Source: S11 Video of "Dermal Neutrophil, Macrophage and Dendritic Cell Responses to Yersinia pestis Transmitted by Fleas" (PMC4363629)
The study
The authors let rat fleas (Xenopsylla cheopis) feed on the ears of anaesthetised mice and film host cells and plague bacteria in the living skin by confocal microscopy.

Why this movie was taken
It is the case with bacteria deposited, in a set that also has an uninfected flea bite, blocked fleas that left no visible bacteria, and no fleas. A CD11c-YFP mouse ear was exposed for 50 min to 6 fleas blocked with Y. pestis pMcherry (attenuated strain, no virulence plasmid). Yellow: YFP+ cells, called dendritic cells by the authors, though YFP is not exclusive to them. Red: bacteria; in similar images of other mice the paper attributes red background to autofluorescent hair and follicles. Blue: Sytox Blue, nuclei of cells damaged by feeding, marking bites, shown only at the start. Single panel; Z stacks every 2 min, 20x objective, starting ~15 min after feeding. The caption says 4 h; the last frame's clock reads 4 h 57 min (its zero is not explained). No scale bar.

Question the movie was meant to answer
How do YFP+ cells behave over time around a bite site containing bacteria, and do they interact with the bacteria?

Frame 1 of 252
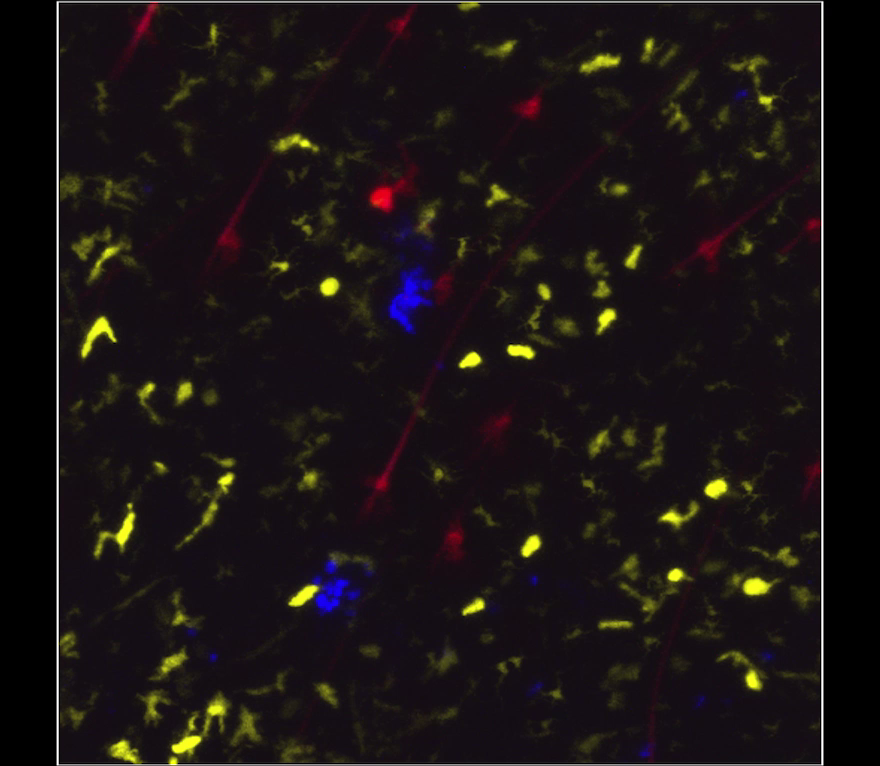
The ear dermis has just been probed by flea mouthparts, and its resident CD11c-YFP cells are the sentinels whose response is about to be followed. Such cells normally sample tissue with their processes; after injury or infection some migrate, take up microbes, or leave through lymphatics toward the draining node. Flea feeding delivers saliva, mechanical damage and, here, possibly *Y. pestis* together. This strain lacks the virulence plasmid, so it cannot inject the Yop proteins that disable host phagocytes.

Two clusters of Sytox-positive nuclei mark damaged cells, probably two bites. The YFP+ population is mixed: dim, finely branched cells, perhaps Langerhans cells or sessile dermal dendritic cells, lie among brighter rounded or elongated cells that may be more motile dermal dendritic cells or macrophages. They are scattered through the tissue, with no ring around either bite, although one bright cell already abuts the lower cluster.

Most mCherry-channel signal follows parallel hair shafts and their follicles, as autofluorescence would. The brightest compact mass, beside the upper bite and without an obvious shaft, is the best candidate for deposited bacteria, but its shape alone cannot prove that. The test is whether YFP+ cells now converge on the bites, or contact and carry off bacteria.

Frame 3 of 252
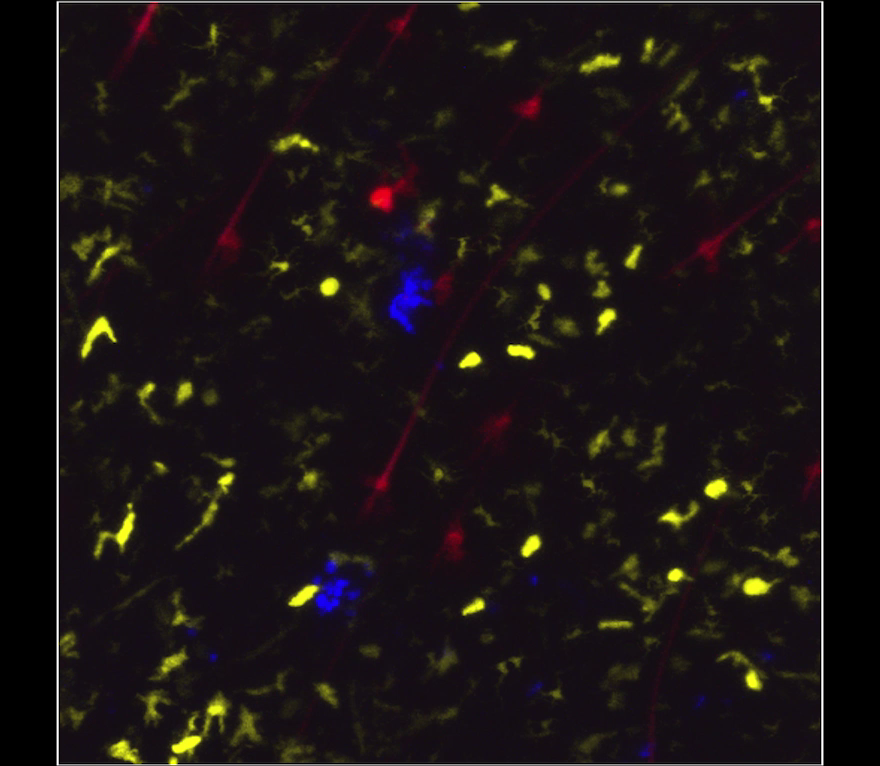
The system shows no visible change: every YFP+ cell, from the finely branched ones to the bright compact ones, keeps its position and outline, the Sytox-positive nuclei at both bites are the same, and the candidate bacterial mass has neither moved nor been touched by a cell.

This stillness probably says little about the cells. In other work on mouse skin, motile dermal dendritic cells crawl several micrometres per minute and even sessile ones flex their processes, so some shape change would be expected over two 2-min steps. Complete stillness across all cell types suggests the opening picture, with its Sytox overlay, is simply being held to mark the bites. It should therefore not be read as paralysis of the cells or indifference to the bacteria. The arrangement remains the baseline, with one bright YFP+ cell already beside the lower bite and no recruitment yet shown at either.

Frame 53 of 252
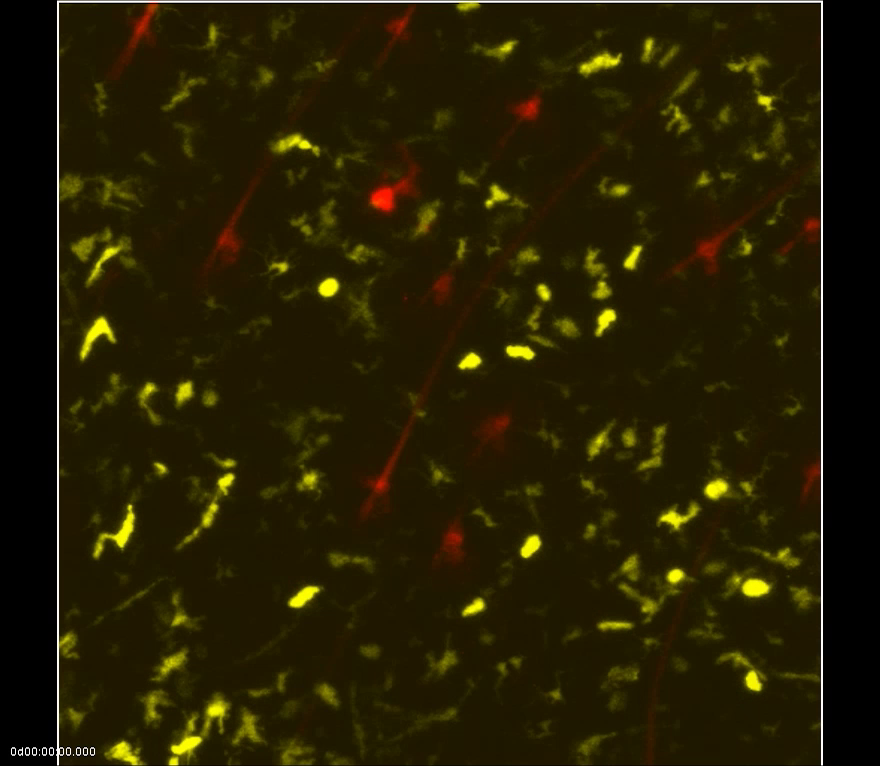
The YFP+ cells are still at their starting positions. The clock now reads zero, which supports the earlier reading that the opening was a held picture, so its stillness is not a biological response. The bright rounded and elongated cells match that picture almost one for one, including the cell beside the lower bite, and no cluster has formed at either bite. Slight differences in the faint branched cells could be process movement or a change in depth or contrast.

The damaged nuclei have not been cleared; the Sytox channel is simply no longer shown. Its removal exposes a tiny mCherry-channel spot inside the upper bite's damage zone, away from any hair shaft, which could be a small bacterial deposit previously hidden by Sytox. The larger candidate mass remains in place. A dim YFP+ cell near it overlaps red signal, as it did before, but overlap in a projected stack does not establish contact or uptake.

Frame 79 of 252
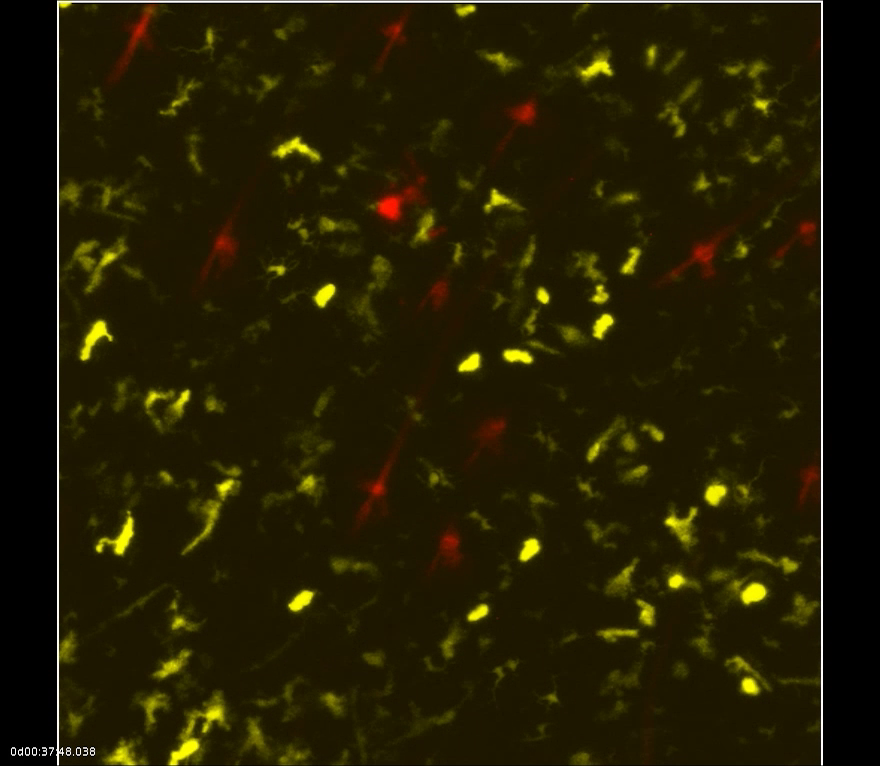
Over these 38 minutes the YFP+ network is active locally but is not mobilising toward the bites. Most bright compact cells hold their places, bending or rotating slightly, and finely branched cells keep their posts while their processes shift. A few dimmer cells do more: one below the candidate bacterial mass stretches and shifts by roughly a cell length, mostly in the second half. Far from the bites, two neighbouring cells extend toward each other and form a ring-like outline. Such scattered remodelling looks more like surveillance, perhaps around vessels or follicles, than chemotaxis to a shared source.

The mCherry-channel signal that overlapped the dim cell near the mass now lies beside it, which weakens the case for uptake there. The mass looks more angular, but its small shift is mostly shared by the follicles, so the tissue has drifted rather than the deposit moving, and no YFP+ cell surrounds it. Hair shafts fade meanwhile, so a change in imaging depth or bleaching could contribute. The tiny spot in the upper bite stays unattended and is faint by the end.

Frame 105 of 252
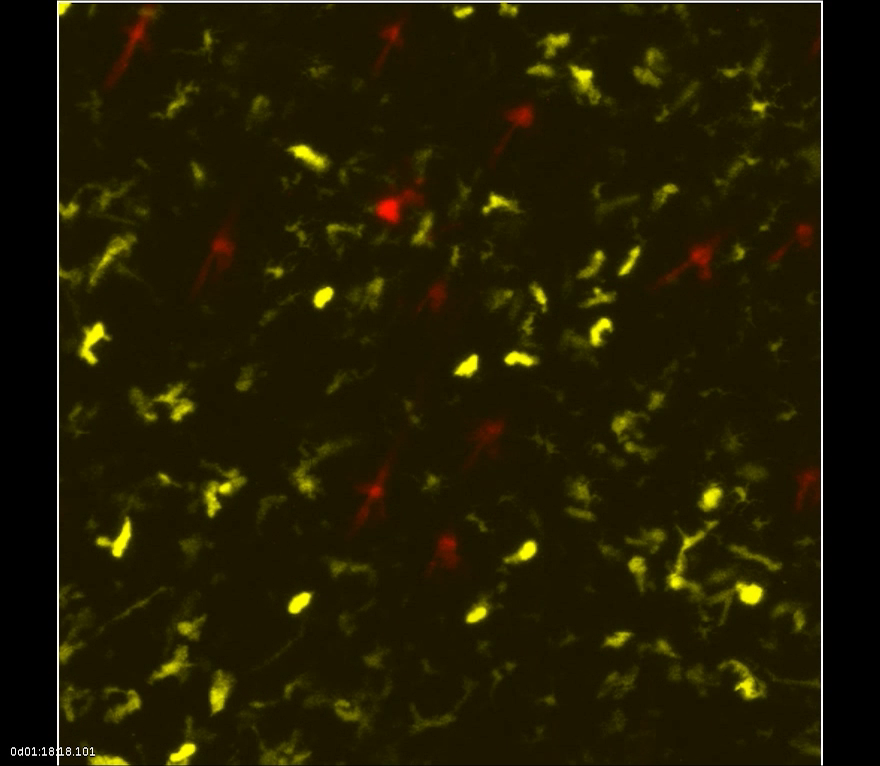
The YFP+ cells are now splitting more clearly into two behaviours: bright compact cells that stay put and dimmer cells that keep reshaping and crawling. Over about 40 minutes, a stubby branched cell far from the candidate bacterial mass forks and stretches into a long Y spanning the gap between two bright round cells, which barely move. Such extension probably reflects actin-driven probing or squeezing through collagen, though projection cannot show whether the cells touch. Elsewhere, a long cell draws itself into a compact body, and the ring-like outline breaks up, so that arrangement was transient.

Most changes share no direction, favouring local surveillance over recruitment. One exception is small: the bent bright cell above the mass shortens from its far end, so that its body finishes about a third of a body length nearer the mass. On its own this could be chance.

The mass stays in place, and its dim neighbour neither engulfs it nor leaves. A faint extension roughly parallel to the hairs keeps follicle autofluorescence possible.

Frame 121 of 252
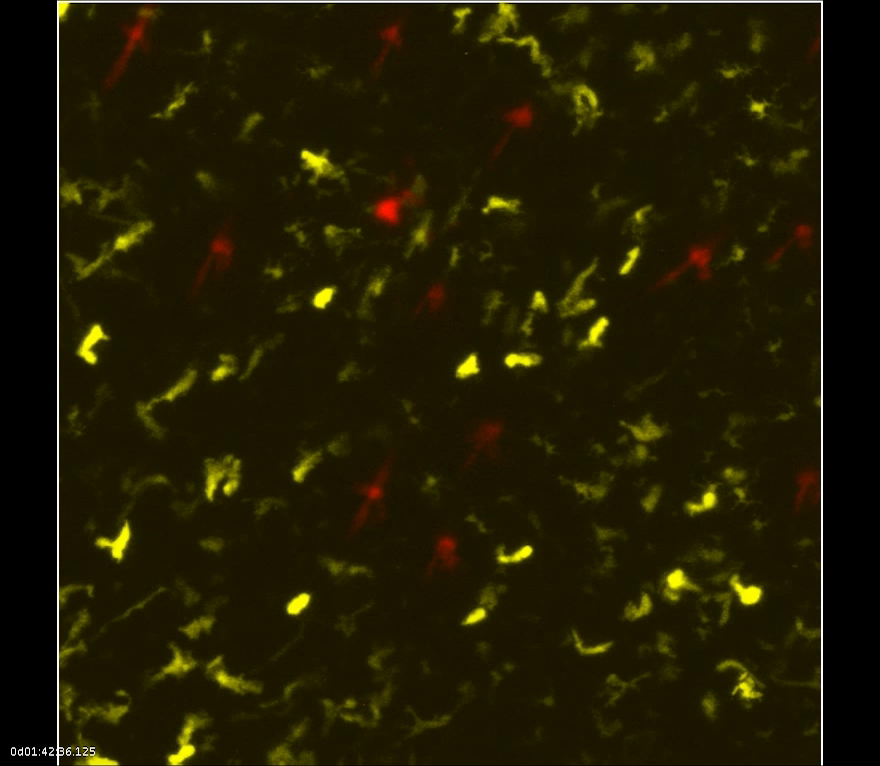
The Y-shaped cell has reversed its exploration. Its fork closes within about 11 minutes, and over the next 8 the remaining arm shortens onto the small round cell that its foot had reached, leaving one larger bright body. Loss of adhesion and actomyosin contraction probably pulled the arm in. Because the two cells now overlap in projection, this does not prove that one cell passed from extended to compact. Fine processes that seem to bridge this body to its round neighbour have largely separated by the end, so any contact was brief. That neighbour puts out short processes while its body stays put.

At the lower right margin, a bright compact cell behaves differently: its smooth outline breaks into a knotted, spiky cluster with a beaded thread. This looks like early fragmentation, perhaps of a dying cell, though no death marker is shown now. Elsewhere, a clump stretches into a long diagonal form.

The bright cell nearest above the candidate bacterial mass spreads and branches partly toward it, and its body advances about a third of a body length. It does not reach the mass, which is unmoved and not engulfed. One approaching cell is not yet recruitment.

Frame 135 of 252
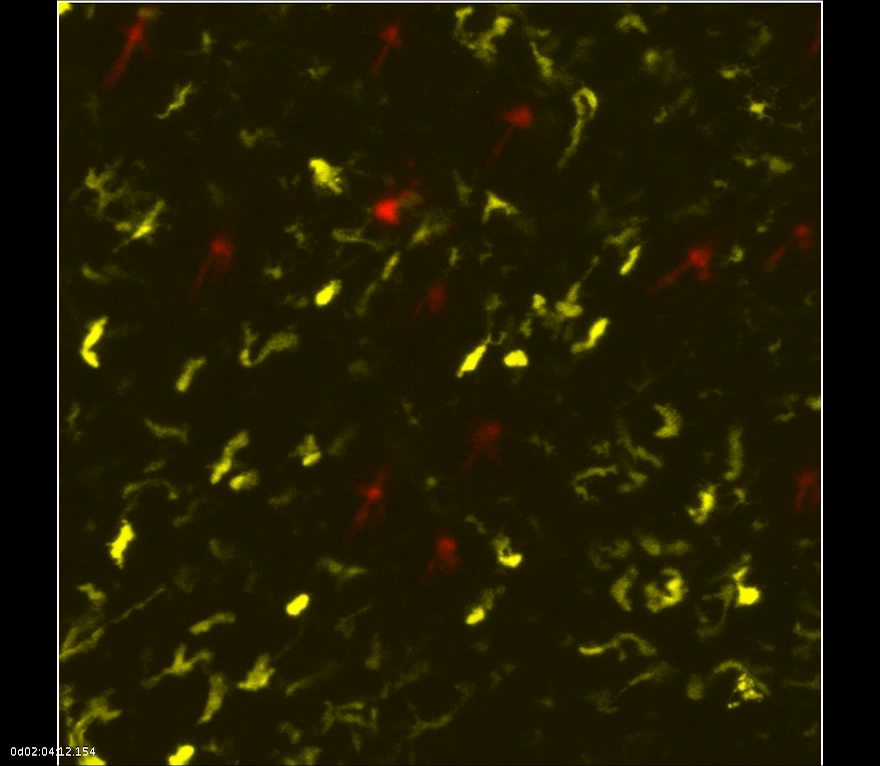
The YFP+ cells keep remodelling locally. Left of the bites, a long, bent form separates within about 3 minutes into a bright upper body and a dim, curved lower one. The upper body then shortens and turns while the lower barely moves, so these were more likely two touching or overlapping cells than one, although shedding of a trailing process is possible. A clump below them likewise resolves into a long body and a small oval one, so some apparent single-cell shapes may be pairs.

Far from the bites, a bright round cell opens into a dimmer ring over the last 5 minutes, probably as its cytoplasm spreads, so compactness looks reversible. At the lower right margin, by contrast, the knotted cell keeps breaking up, with separate beads beside it by the end. Such beading fits cell death, or shedding of fragments, better than exploratory reshaping.

The bright cell above the candidate bacterial mass draws its branches in, but its body continues toward the mass, about half a body length in 21 minutes. Pulling the body up behind shortened branches is how a slow crawl would look, so its approach is sustained rather than abandoned. Dim cells nearby stretch, but none engulfs the unmoved mass, and no cluster forms.

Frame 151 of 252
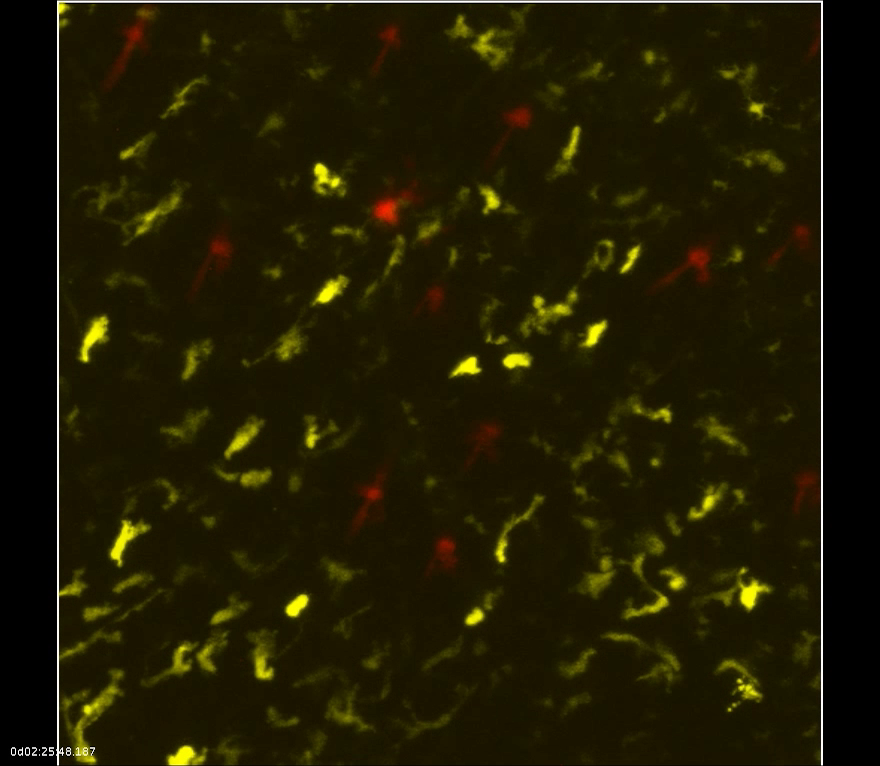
The YFP+ cells keep exchanging compact and extended shapes without gathering at the bites. The clearest case is a bright compact cell with a short dim branch, below the central follicles. From about 11 minutes in, the branch lengthens, and by the end the compact base has thinned into a long slender form. This probably reflects cytoplasm flowing into an advancing protrusion, and supports compact and extended forms being states of one cell.

To its right, the ring opens within about 11 minutes into angled strands touching or overlapping dim neighbours, so the ring too was transient. The long and oval bodies left of centre join into a C, then separate by the end, supporting the idea that they are two cells meeting only briefly.

The bright cell above the candidate bacterial mass becomes lobed and stops advancing. The bright cell below it, round and inert until now, lengthens along a line pointing roughly toward the mass, its first clear activity. The mass is neither moved nor surrounded, so there is still no visible uptake.

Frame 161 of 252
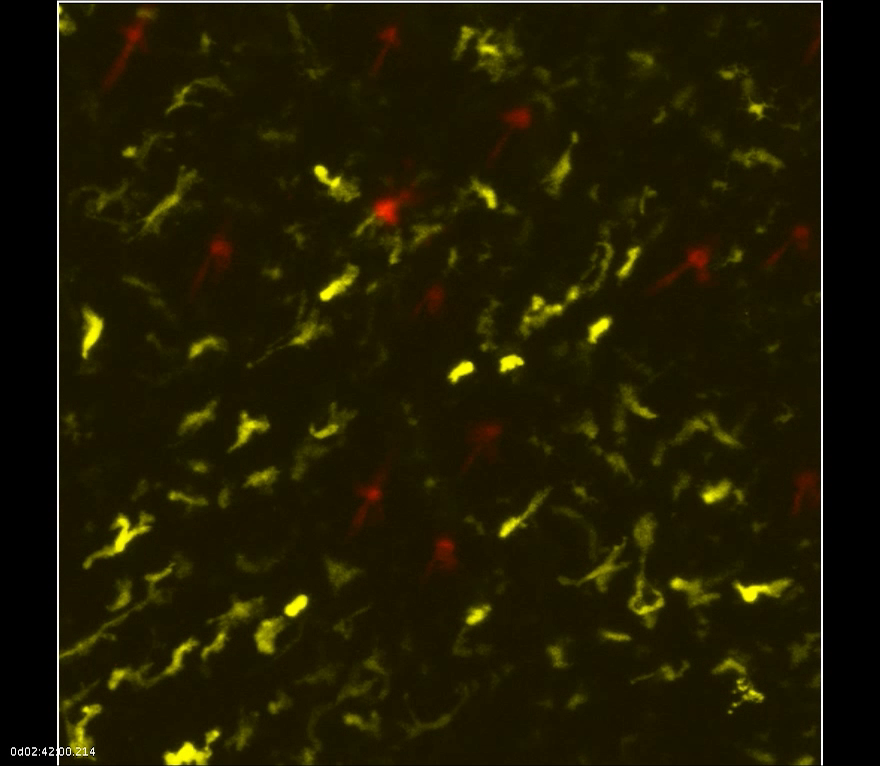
Some YFP+ cells now show what looks like a crawling cycle rather than only shape change. The slender cell below the central follicles, which had just lengthened, thickens again as its rear is drawn up toward its leading end, so its body shifts a short way forward. This fits protrusion followed by actomyosin-driven rear retraction. At the far left, a dim cell moves about a body length up to a bright forked neighbour and abuts it. To the right, the angled strands close into a stalked ring.

Movement near the lower bite now has a direction. A dim cell crawls up to the bright compact cell at its edge and reaches it by the end, and elongated cells line up to its left, so YFP+ signal in that patch about doubles. The damaged zone itself stays sparse.

At the candidate bacterial mass, a dim branched cell turns into a thin streak whose tip meets the mass's edge. The bright cell above spreads partly toward it, and the one below stays stretched out and has edged closer. In projection this could be probing or overlap; the mass is unmoved, with no visible uptake.

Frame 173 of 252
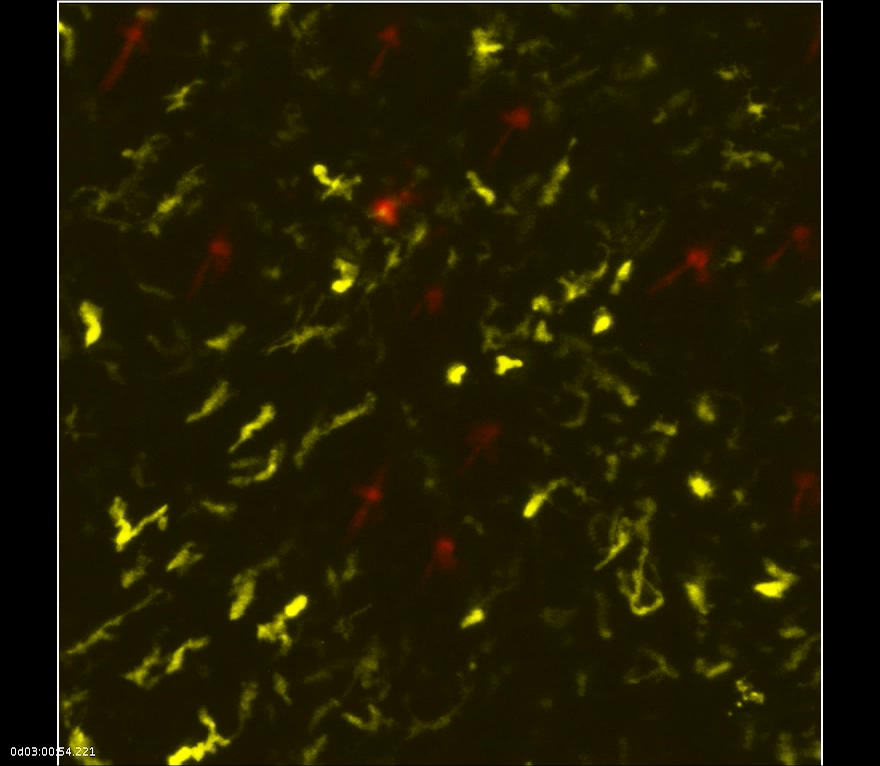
A dim YFP+ cell has moved onto the candidate bacterial mass, the closest encounter so far. The streak that touched the mass's edge slides inward over about 19 minutes, its outer end drawn in behind it, until a compact bright spot lies over the mass's core. This fits a small cell or process that has climbed onto, beneath or into the deposit; projection cannot say which, and no signal is carried away, so uptake is not shown. The bright cell below the mass bends and shifts about a third of a body length toward it.

The slender cell below the central follicles keeps crawling, its bright rear advancing perhaps half a body length while the front bends aside. To its right, a spiky dim cell polarises into a trailing-tailed form and moves against the stalk of the ring, which narrows into a long loop but holds its place.

Left of centre, a cup-shaped cell and its faint tail become one long strand, roughly parallel to several neighbours; shared fibres or vessels probably guide them. At the lower bite, the dim arrival stays against its bright neighbour. At the far right, one bright cell rounds up and another draws in its arm.

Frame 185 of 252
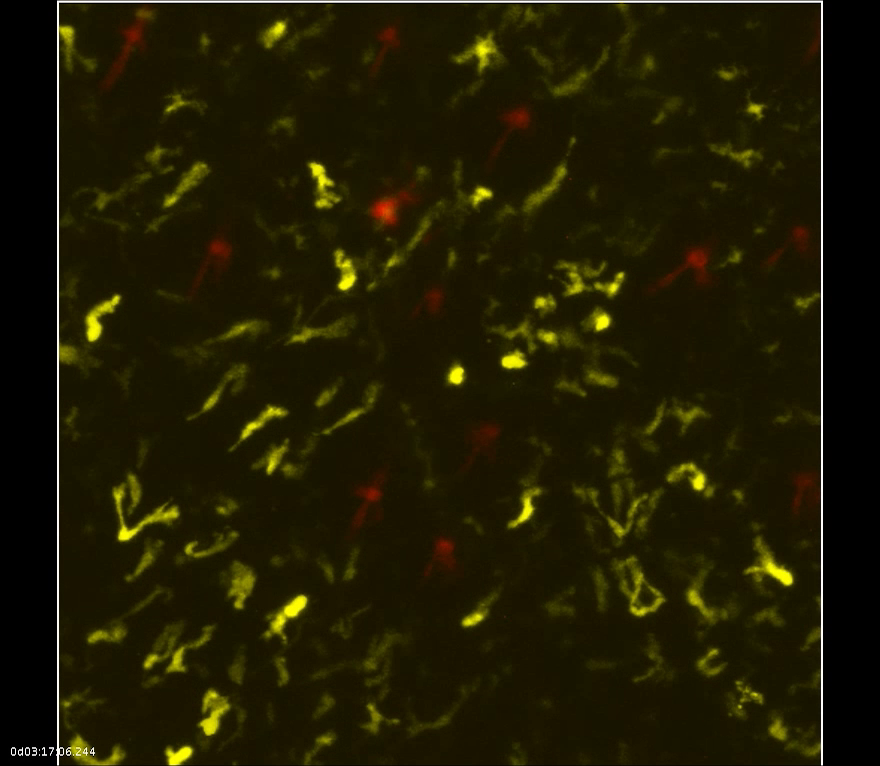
The slender YFP+ cell below the central follicles has paused its crawl and repolarised. Its leading process is withdrawn within about 5 minutes, the body becomes compact and spiky, and a new tapered process then extends from the former rear. Such a reversal probably reflects Rac-driven actin assembly shifting to the opposite end, and it argues against a steady guidance cue there.

To its right, the tailed cell pulls in its tail, then opens into a V with its apex almost fixed, so its encounter with the loop was brief. Farther right, two bright compact cells extend arms, one curling through a C shape first, which again shows compactness is reversible.

The YFP+ spot over the core of the candidate bacterial mass persists, becoming fainter and less sharply outlined, so the overlap has now outlasted a passing touch. The bright cell below crawls nearer, by about half a body length, and raises a knobbly front. The one above withdraws its branches. Dim fragments beside the mass now form one long strand, perhaps a single stretched cell, but it passes alongside. The mass remains in place, with no mCherry signal seen leaving in a cell.

